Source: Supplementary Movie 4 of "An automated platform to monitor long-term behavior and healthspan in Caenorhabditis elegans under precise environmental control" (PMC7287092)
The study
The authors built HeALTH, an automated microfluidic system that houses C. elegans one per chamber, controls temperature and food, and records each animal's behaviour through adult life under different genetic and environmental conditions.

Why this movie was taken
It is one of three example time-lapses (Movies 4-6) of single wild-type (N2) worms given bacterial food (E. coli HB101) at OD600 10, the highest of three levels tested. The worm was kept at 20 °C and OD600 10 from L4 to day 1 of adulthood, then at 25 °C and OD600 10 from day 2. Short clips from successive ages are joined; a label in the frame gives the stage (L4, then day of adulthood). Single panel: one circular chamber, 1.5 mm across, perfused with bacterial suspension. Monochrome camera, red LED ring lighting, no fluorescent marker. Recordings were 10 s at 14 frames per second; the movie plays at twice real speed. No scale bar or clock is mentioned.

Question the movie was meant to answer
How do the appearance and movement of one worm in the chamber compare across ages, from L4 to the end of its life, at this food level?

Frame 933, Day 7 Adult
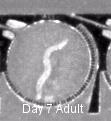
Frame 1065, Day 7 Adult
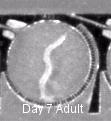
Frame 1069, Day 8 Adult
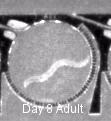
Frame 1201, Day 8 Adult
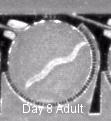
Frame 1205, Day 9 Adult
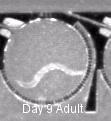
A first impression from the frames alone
Faint material appears in the chamber days before the dense mass, while the worm still moves. Seen: diffuse pale material lies beside the lower body at day 7 and under the body at days 8 and 9. A hooked patch is present at day 11. At day 12 streaks and grain lie on the concave side, while the crescent on the convex side is smoother and darker. The notes mention some patches singly, and the summary dates the mass to day 13, after movement stopped. Inference: accumulation may begin in mid-life and grow gradually, with the body already acting as a partition at day 12. That weakens the idea that immobility alone started it and leaves room for poor flow to have contributed to decline. Lighting differs between days and the haze is faint.

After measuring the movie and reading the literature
Pale material comes and goes before worm stops
In chambers fed the densest bacteria, pale material appears while the worm still moves and can be gone a day or more later, so the films do not support steady build-up from mid-life, and why it gathers, or whether it harms the worm, is not shown.

What could not be tested comes first: no movie measures flow, identifies the pale material, or shows an empty chamber, and there is about one 10 s clip per day. Cause and harm are therefore open.

The worm lives in a thin round chamber fed with bacteria that leave through a comb of slits. The first reader saw faint material days before the dense mass of day 13 and proposed gradual accumulation from mid-life, with the body already a partition at day 12.

Two early patches are real. Against 2.9-5.1 % local contrast on days 4 and 6, a day-7 patch reaches 9.3 % and a day-11 hook 18.5 %, both with a moving worm. Days 8 and 9 are marginal and day 10 is at baseline. The day-12 worm is motionless in its clip, and its brightness step at the body, 1.08-1.11, lies within control clips, which reach 1.18. Bright material, probably inviable eggs, was present from day 1.

Other OD10 movies argue against steady growth. In Movie 5 the comb side goes 0.94, 1.23, 1.04 on days 10 to 12, with a plainly moving worm and unchanged movement on day 12. In Movie 6 half the chamber is bright on day 11 (1.27), even on day 12 (0.997), and bright again on day 14 (1.29), though that worm hardly moves within these clips. Movie 2 (OD5) has speckled haze that comes and goes by eye; Movies 1 and 7 have none of the mass. So material accompanies a moving worm in 3 of 3 OD10 movies, strongly in 1 of 3.

I first favoured the body as partition. Tested, a step above control along most of the body occurs in only 3 of 9 hazy or late OD10 clips, all with worms that had little or no movement. The body may shape the late mass; it is not shown to start it.

The paper's Fig 2a, unremarked, shows about 9 of 60 chambers filled or half filled beside clear neighbours, mostly with no visible worm. This favours a single-chamber, outlet-side cause over an upstream batch, although events around days 11 and 13-15 coincide in all three OD10 movies. The text treats clogging as upstream and says aggregation on small features is avoided; Fig 1e averages would hide it. Suppl. Fig 5 and Fig 6 plot only behaviour and lifespan.

NemaLife reports worms blocking outlets and bacterial aggregates. What is left as new is modest: fill can begin with a moving worm and clear between daily clips. It is mainly a caution for high-food data.

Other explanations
1. Gradual mid-life build-up into the mass (first reader): about 10 %. For: days 7, 11, 12, then 13. Against: day 10 at baseline and clearing in Movies 5 and 6.
2. Body as partition is the main cause: about 10 %. For: Movie 4 days 13-14, Movie 5 day 14, and 80 um chamber height close to adult diameter. Against: full step in only 3 of 9 clips, all with worms that had little or no movement; filled chambers without a visible worm.
3. Upstream clumps or batch changes: about 10 %. For: all three OD10 movies have an event at day 11 and again at days 13-15, and filters, tubing and food are changed on a schedule. Against: in Fig 2a neighbouring chambers are clear.
4. Egg, carcass or gut debris: about 4 %; could explain small early patches, hardly half a chamber in a day.
5. Optical artefact: about 1 %.
Separate and untested: whether poor flow contributed to decline. In Movie 5 movement was the same the day after the episode (571 then 543 px), n = 1.

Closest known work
Nearest: PMC7287092 (source, opened in passages and figures): Fig 2a already shows filled chambers. Left as new: timing against the worm's movement, and clearing between days, in 3 OD10 movies.
PMC7530743 NemaLife (opened in passages): in pillar-less chips worms gather at sieve channels 'blocking the flow of fluid', and white spots are called bacterial aggregates. Same failure mode; many-worm washed chambers, no daily time course of fill.
PMC6778082 (opened in passages): bacterial aggregation and clogging in single-worm chambers, avoided with 24 parallel filters.
PMC7252395 (opened in passages): OP50 clogging may be auto-aggregation and not biofilm; mechanism lead only, different strain.
PMC8309694 (search abstract only): dirt accumulation on plates.

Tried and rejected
- Whole-chamber SD as an early-rise test: no trend from day 1 to 11 (2.9-4.0 %); it does find day 13 (17.7 %).
- Residual maps: 99th percentiles near 17 % on days 8-9 look like egg or body edges; not used. Output truncated in the Movie 1 table.
- Grain comparison at day 12: against the first reader.
- Body-partition reading, my first choice: tested and downgraded. Control steps reach 1.18 (Movie 6 day 12, Movie 7 day 22). Some automatic body fits are poor (residual up to 13 px); Movie 7 days 19-20 and Movie 1 days 19, 22, 23 gave no value.
- Movie 6 days 11-13 as a moving worm: within-clip motion nil or jitter.
- Movie 2 chamber/channel ratio: lighting-sensitive, qualitative only.
- Harm from poor flow: not testable; Movie 5 (n = 1) shows no drop next day.

